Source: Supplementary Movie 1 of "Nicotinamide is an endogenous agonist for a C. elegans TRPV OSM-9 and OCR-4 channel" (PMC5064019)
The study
The authors study NAM and TRPV ion channels in C. elegans, Drosophila and frog oocytes. In Drosophila, the TRPV subunits Nanchung and Inactive work in chordotonal neurons, which sense vibration and sound.

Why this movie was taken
To demonstrate the imaging assay in one living third-instar Drosophila larva mounted on agar. Neurons express the calcium sensor GCaMP6 (medium kinetics; brighter when cytosolic calcium rises) under elav-Gal4; the line also carries UAS-mRFP1. Methods name the imaged group as lateral chordotonal organ 5 (dendrites, cell bodies and proximal axons). Single panel, 'Fire' colours: black/purple low, yellow/white high. Printed labels mark the periods, such as 'Rest' and 'NAM Rest'. Rest alternates with mechanical stimulation (rubbing the microscope base with a ribbed bottle), before and after adding 1 M NAM. Continuous confocal scanning, 20x, zoom 5; saved at 4 frames per second. Real frame interval not stated for this movie; no scale bar seen in the first and last frames.

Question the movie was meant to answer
Does GCaMP6 fluorescence in these neurons change with mechanical stimulation or NAM, and how does it compare between rest and stimulation before and after NAM?

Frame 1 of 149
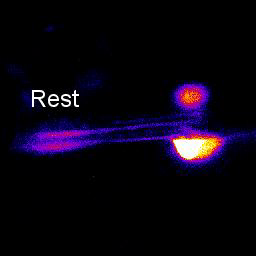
The lateral chordotonal organ is a stretch receptor slung beneath the larval body wall, made of five parallel units. In each, a bipolar neuron sends a ciliated dendrite to attachment and support cells (unlabelled here) that hold it under tension, and an axon toward the central nervous system. In earlier work, vibration strains the cilium and opens mechanosensitive channels, with Nanchung–Inactive, a calcium-permeable TRPV channel in the cilium, required for the response. Depolarisation then lets more calcium into the cell body. GCaMP6 reports that calcium, so the experiment asks whether vibration and NAM raise it, and whether NAM changes the response to vibration.

The neurons are now at rest, before NAM, so this is the baseline. Two intensely fluorescent compartments, probably cell bodies, are linked by thin parallel processes to a dimmer pair of spindle-shaped swellings. These are probably the distal dendrites, since a faint, axon-like process leaves the opposite side of the brighter body; the reverse polarity is possible. Not all five neurons can be separated. The difference between the two bodies could reflect resting calcium, but also reporter level or focal depth. The brightest is already at the top of the display scale, so further rises there could be hidden.

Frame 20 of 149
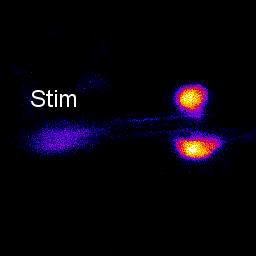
The chordotonal neurons answer the onset of vibration with a calcium rise that fades before the stimulation label ends. The rise began with the label: the processes and distal swellings peaked within about half a second of playback, and the dimmer cell body reached about three times its resting signal shortly after. The unsaturated part of the brighter body climbed too, and at least four parallel processes brightened. Such a joint rise fits strain opening mechanosensitive channels in the cilia, including Nanchung–Inactive, with depolarisation then probably carrying calcium entry into the cell bodies.

The processes then dimmed before the cell bodies, but fast calcium clearance from thin neurites is not the whole story, because the processes, axons, lower body and distal swellings have all fallen below their resting levels while the upper body is still above its own. The paired swellings blurred into one patch at onset and have not sharpened, so movement out of focus probably explains part of this. A true undershoot is also possible: in other recordings these neurons fire at rest, about 47 spikes per second in the organ's nerve (PMC11418168), so a pause could lower calcium. A separate bright spot outside the organ rose and faded with it; it could be another mechanosensory neuron or share the same movement.

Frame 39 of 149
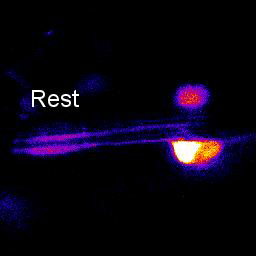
The chordotonal neurons mounted a second calcium rise late in the vibration, then recovered after it stopped. The upper cell body climbed to the top of the scale, and the lower one and the parallel processes brightened too. The distal swellings stayed blurred and the pattern of processes barely changed throughout that climb, so a large focal shift is unlikely to have caused it. The earlier fade was therefore a dip, not the end of the response; an uneven hand-made stimulus fits better than lasting adaptation.

The upper body held its peak for the first three frames labelled rest, then fell to about half within roughly another second of playback. With the channels probably closing, pumps and exchangers would clear calcium, while GCaMP6's own kinetics slow the visible decay. The paired swellings sharpened abruptly near the end of the plateau, so movement contributes to the timing and size of the fall.

The lower body brightened at rest. Part of this came with the refocusing, but the recovery went on for about three seconds after the swellings had sharpened, so slow drift in depth, or return from an undershoot as resting firing resumed, may explain the rest. Its saturated and dimmer halves meet at a sharp border, suggesting two abutting neurons with different reporter levels or resting calcium.

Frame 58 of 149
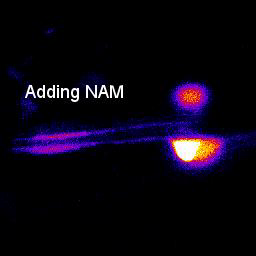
The chordotonal neurons responded to a second round of vibration and are now recovering as NAM is added. Little changed at the first sign of stimulation. Then the upper cell body rose sharply to the top of the scale, the dimmer half of the lower body climbed until much of it merged with the saturated half, and several parallel processes brightened. Both bodies stayed high until near the end of the stimulus, and the upper body and processes reached much the same level as in the first bout, so that bout left no lasting desensitisation.

The processes again dimmed while the bodies were still bright, and again dropped to about half their resting level before recovering. The lower body dipped too. This undershoot lasted into the moment when the distal swellings had already sharpened, so blur there does not fully explain it; a remaining change of depth or a pause in resting firing could.

The upper body has fallen back close to its previous resting level, and the border inside the lower body has reappeared. NAM has produced no obvious calcium rise so far, but this decay resembles the previous recovery and cannot be credited to NAM. When the compound reaches the neurons is also unknown.

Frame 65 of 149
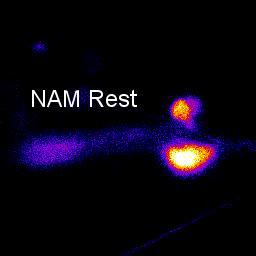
The chordotonal neurons were close to a steady resting state before the disturbance that came with adding NAM, and no calcium response to NAM can yet be separated from movement. Both cell bodies first held their levels, so recovery from vibration was nearly complete. Then the organ shifted and changed depth: the paired distal swellings blurred together, every compartment dimmed, and the lower body lost its saturated core. A thin neurite, probably from another neuron, came into view at the same time, so defocus explains this dip better than calcium clearance.

At NAM rest, part of the upper body is brighter than before the addition, and the lower body's core has saturated again. That could be an early calcium rise through Nanchung–Inactive, but the distal swellings and the separate neurite brightened too, so refocusing may account for much of it.

The new plane also shows that the upper "body" is probably two abutting neurons of unequal brightness, not one as described earlier.

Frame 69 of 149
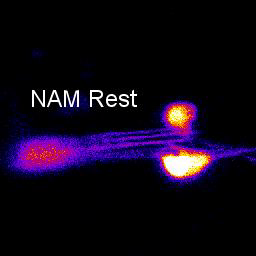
The chordotonal neurons now show a calcium rise at rest in NAM, without labelled vibration. For most of the interval the cell bodies changed little, while the separate neurite faded as the organ drifted back in depth. One process and the distal swelling then brightened slightly, and in a single step nearly the whole organ followed: swelling, at least three parallel processes, both cell bodies and the axons.

Refocusing explains this step poorly, because the organ barely moved, the swellings stayed merged and blurred, and faint spots outside the organ did not brighten with it. NAM opening Nanchung–Inactive in the cilia is a plausible cause, with depolarisation probably carrying calcium entry into the bodies and axons. The strong relative gain in the thin processes and swelling fits their small volume, and dendritic entry if the polarity is right. Mechanical disturbance from adding the solution, or the strong osmotic load of 1 M NAM, could also excite these stretch receptors.

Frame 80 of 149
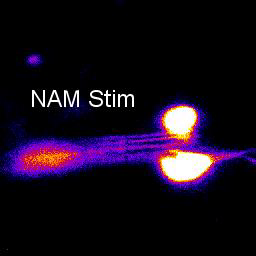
The chordotonal neurons drove their calcium rise to its highest level yet while still at rest in NAM, so labelled vibration did not cause it. Both cell bodies saturated across nearly their whole area, including the dimmer halves. The processes reached about twice, and the distal swelling about two and a half times, their highest levels during vibration before NAM, and the proximal axons brightened too. The step in my last note was only the start of this climb.

The processes and swelling eased by about a fifth from an early peak but stayed well above their pre-rise levels. After vibration, processes dimmed quickly, so this suggests continuing calcium entry, as expected if NAM holds Nanchung–Inactive open. Osmotic stress or slowed calcium clearance could also sustain it.

The separate bright spot outside the organ, which had also brightened during both earlier vibrations, climbed later and more gradually. If it belongs to another sensory neuron, NAM or the solution is exciting more than this organ; refocusing could add to it.

Vibration has added no clear further rise. Saturation would hide one in the bodies, but the unsaturated processes and swelling did not climb past their peak; their brief blurring looks like movement. NAM may already have used up most of the response.

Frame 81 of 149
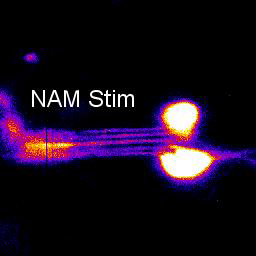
The chordotonal organ is being moved, and its neurons show no calcium rise that can be credited to vibration in NAM. Its distal end swung much farther than the cell bodies, so the organ pivoted or tilted. At least four processes sharpened, and one now runs as a bright ridge into the distal swelling while the proximal axons became fainter. That opposite change suggests the focal plane now cuts the distal dendrites better and the axons less well. Calcium entry at the dendrites could add to the brighter ridge, but a single step cannot separate the two. The cell bodies remain saturated, so calcium is still high there but any increase is hidden.

A bent extension has appeared beyond the swelling. It cannot be the thin neurite seen while NAM was being added, which lay on the cell-body side. It could be the organ's own distal tip bent into view, another neurite lying there, or the organ smeared by moving during the scan; it is far too sudden for growth. Vibration or a larval muscle contraction could have caused the movement: in other larvae, abdominal muscle contraction bends this organ from straight into an S-shape (PMC11418168).

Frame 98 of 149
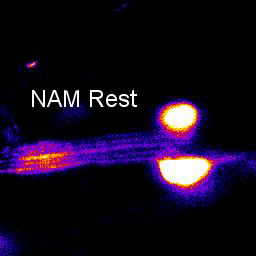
The chordotonal neurons stayed at high calcium through vibration in NAM and into the following rest, with no clear response to either transition. The processes and distal swelling, which had room to brighten, did not rise in a sustained way, and both cell bodies stayed saturated when vibration stopped, whereas before NAM the upper body fell steeply. NAM may be holding Nanchung–Inactive open, leaving vibration little to add. Depolarisation block, osmotic injury from 1 M NAM, GCaMP6 near its own ceiling or a weak stimulus could look similar, and rises in the saturated bodies remain hidden.

The signal has nevertheless eased slowly. The processes and the upper body's unsaturated rim have each lost roughly a fifth since the organ swung, most of it before the latest tilt that resolved fine dendrite-like strands in the swelling, so that tilt is not the main cause. Partial channel desensitisation, stronger calcium clearance, bleaching or drift could be. The swelling fell less.

The bent extension faded and returned several times, with a thin neurite beside the axons often coming into view at about the same moments. Repeated movement of the organ through the focal plane therefore fits better than scan smear.

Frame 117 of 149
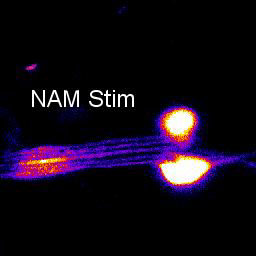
The chordotonal neurons kept high calcium through the rest of the NAM rest period and have not visibly responded to the second vibration in NAM. Both cell bodies stayed saturated at rest, so this is no longer just slow recovery from a single bout: before NAM, the upper body dropped steeply once vibration stopped. The unsaturated processes and distal swelling also made no climb after the stimulus began. Continued opening of Nanchung–Inactive by NAM would fit, but so would impaired calcium clearance or osmotic damage.

The slow easing continued across rest and vibration alike. The processes lost about another quarter and are now near the level that vibration reached before NAM, about twice rest, while both cell-body groups fell more modestly and the swelling hardly at all. Uniform bleaching would not spare the swelling, so partial desensitisation or recovering clearance is plausible, with tilt contributing: the upper body's dimmer neighbour brightened as its saturated core narrowed.

A bright ridge, probably a dendrite, has reappeared in the swelling. It blurred and sharpened together with the separate spot outside the organ, so refocusing explains its return better than calcium entry. This strengthens the focal reading of the earlier ridge.

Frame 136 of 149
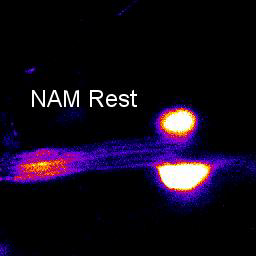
The chordotonal neurons finished their second vibration in NAM with no visible calcium response, and stayed at high calcium when it stopped. Both cell bodies remained saturated, and the unsaturated processes and distal swelling neither climbed during the stimulus nor decayed afterwards. Before NAM, both bouts raised calcium and the upper body then fell, so this second failure makes one weak stimulus a less likely explanation. The slow easing has levelled off, with the processes still about twice their resting level before NAM, as if entry and clearance had come into balance.

The processes and the upper body's dimmer neighbour faded and returned together, during vibration and at rest, so the organ was probably moving between focal planes. The spot outside the organ has fallen to well under half, more than the organ itself; it may be losing calcium or leaving the plane.

In locust auditory neurons, the Nanchung–Inactive agonist pymetrozine induces a lasting depolarising current and eliminates the current evoked by sound (PMC5895997). NAM may act similarly here, but osmotic injury or reporter saturation remains possible, and no recovery after NAM removal has been shown.

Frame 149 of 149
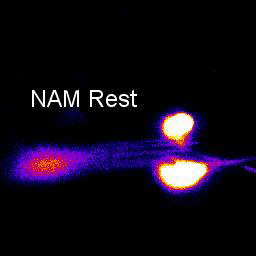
The chordotonal neurons end the movie at rest in NAM with calcium still high: both cell bodies remain saturated, and the processes and distal swelling are still about twice their levels before NAM, with no return to rest. The axons sharpened first, then the dendrite-like strands and parallel processes blurred while a tapered part of the upper group, probably its dimmer neighbour, came into view. The organ therefore probably tilted, bringing the proximal side into focus and the distal side out of it, so the dimmer swelling is not good evidence for falling calcium. The spot outside the organ has vanished; tilt hides it now, but it was already fading, so a loss of calcium there is possible.

The axons stay continuous, without obvious beading, and the cells retain GCaMP6. This argues against gross rupture, but not milder osmotic injury.

Overall, vibration raised calcium twice before NAM; afterwards calcium rose at rest, eased partway to a plateau, and two bouts added nothing visible. Sustained Nanchung–Inactive opening fits best, but this one larva cannot prove it: that needs channel mutants, an osmotic control and unsaturated imaging.

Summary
The lateral chordotonal organ is a set of stretch-sensing neurons held under tension beneath the larval body wall. Vibration is thought to strain their cilia and open channels including Nanchung–Inactive; depolarisation then probably brings calcium into the cell bodies, where GCaMP6 reports it. Times are playback times, since the real interval is unknown.

At rest (frame 1, 0 s), the upper cell-body group was moderately bright and part of the lower one saturated. During the first vibration (labelled frames 11–24, 2.5–6 s), calcium rose at once, dipped, rose again, then fell during rest. A second bout (frames 41–53) raised it to the same level, and it had recovered by frame 58 (14 s), while NAM was being added. Between frames 65 and 69 (16–17 s), after some movement, calcium stepped up without labelled vibration; both groups were saturated by frame 73 (18 s), before vibration in NAM began. The processes reached about twice their highest level before NAM. Through two vibrations and rests in NAM, the signal eased slowly to a plateau by about frame 117 (29 s) but stayed high to frame 149 (37 s). The neurons probably moved from transient, stimulus-driven calcium entry to sustained entry.

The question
Partly. GCaMP6 fluorescence rose in both vibrations before NAM and fell afterwards, most clearly in the upper cell-body group, which rose about threefold (frames 20, 39 and 58). After NAM, fluorescence at rest rose far above the earlier resting level (compare frame 58 with 69 and 73) and was still about two- to threefold higher in the upper group, processes and swelling at frame 149. Vibration in NAM added no visible sustained rise, and rest brought no recovery to the old baseline (frames 80–98 and 109–136).

The rise at rest is clear. The loss of the vibration response is less certain, because the cell bodies were saturated and the unsaturated processes moved through focus. One larva, without a vehicle or osmotic control or channel mutants, cannot show that NAM acts through Nanchung–Inactive.

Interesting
First, after each vibration before NAM, the processes and lower cell bodies dropped below their resting level and then recovered, while the upper body was still elevated. These neurons fire at rest in other recordings (PMC11418168), so a pause in firing could lower calcium; a shift in focus could mimic it. Confidence is low to moderate. Faster volumetric imaging, normalised to the co-expressed mRFP1, with simultaneous nerve recording, would test this.

Second, the rise in NAM began as a near-simultaneous step across processes, cell bodies and axons and kept climbing for about a second. The neurons may have crossed a firing threshold together, or shared a mechanical or osmotic jolt. A spot outside the organ, which had brightened in both vibrations, rose later and more gradually and had vanished by the end, so another neuron may have been affected. The step is clear, its cause is not. Equal-osmolarity sorbitol, graded NAM doses, nanchung and inactive mutants, and a sodium-channel block would separate these.

Third, abutting neurons differed in resting brightness, with a sharp border inside the lower group before NAM. They may differ in resting calcium or tension, or only in reporter level; confidence in a calcium difference is low. A GCaMP6-to-mRFP1 ratio or calibrated lifetime sensor in each cell would decide.

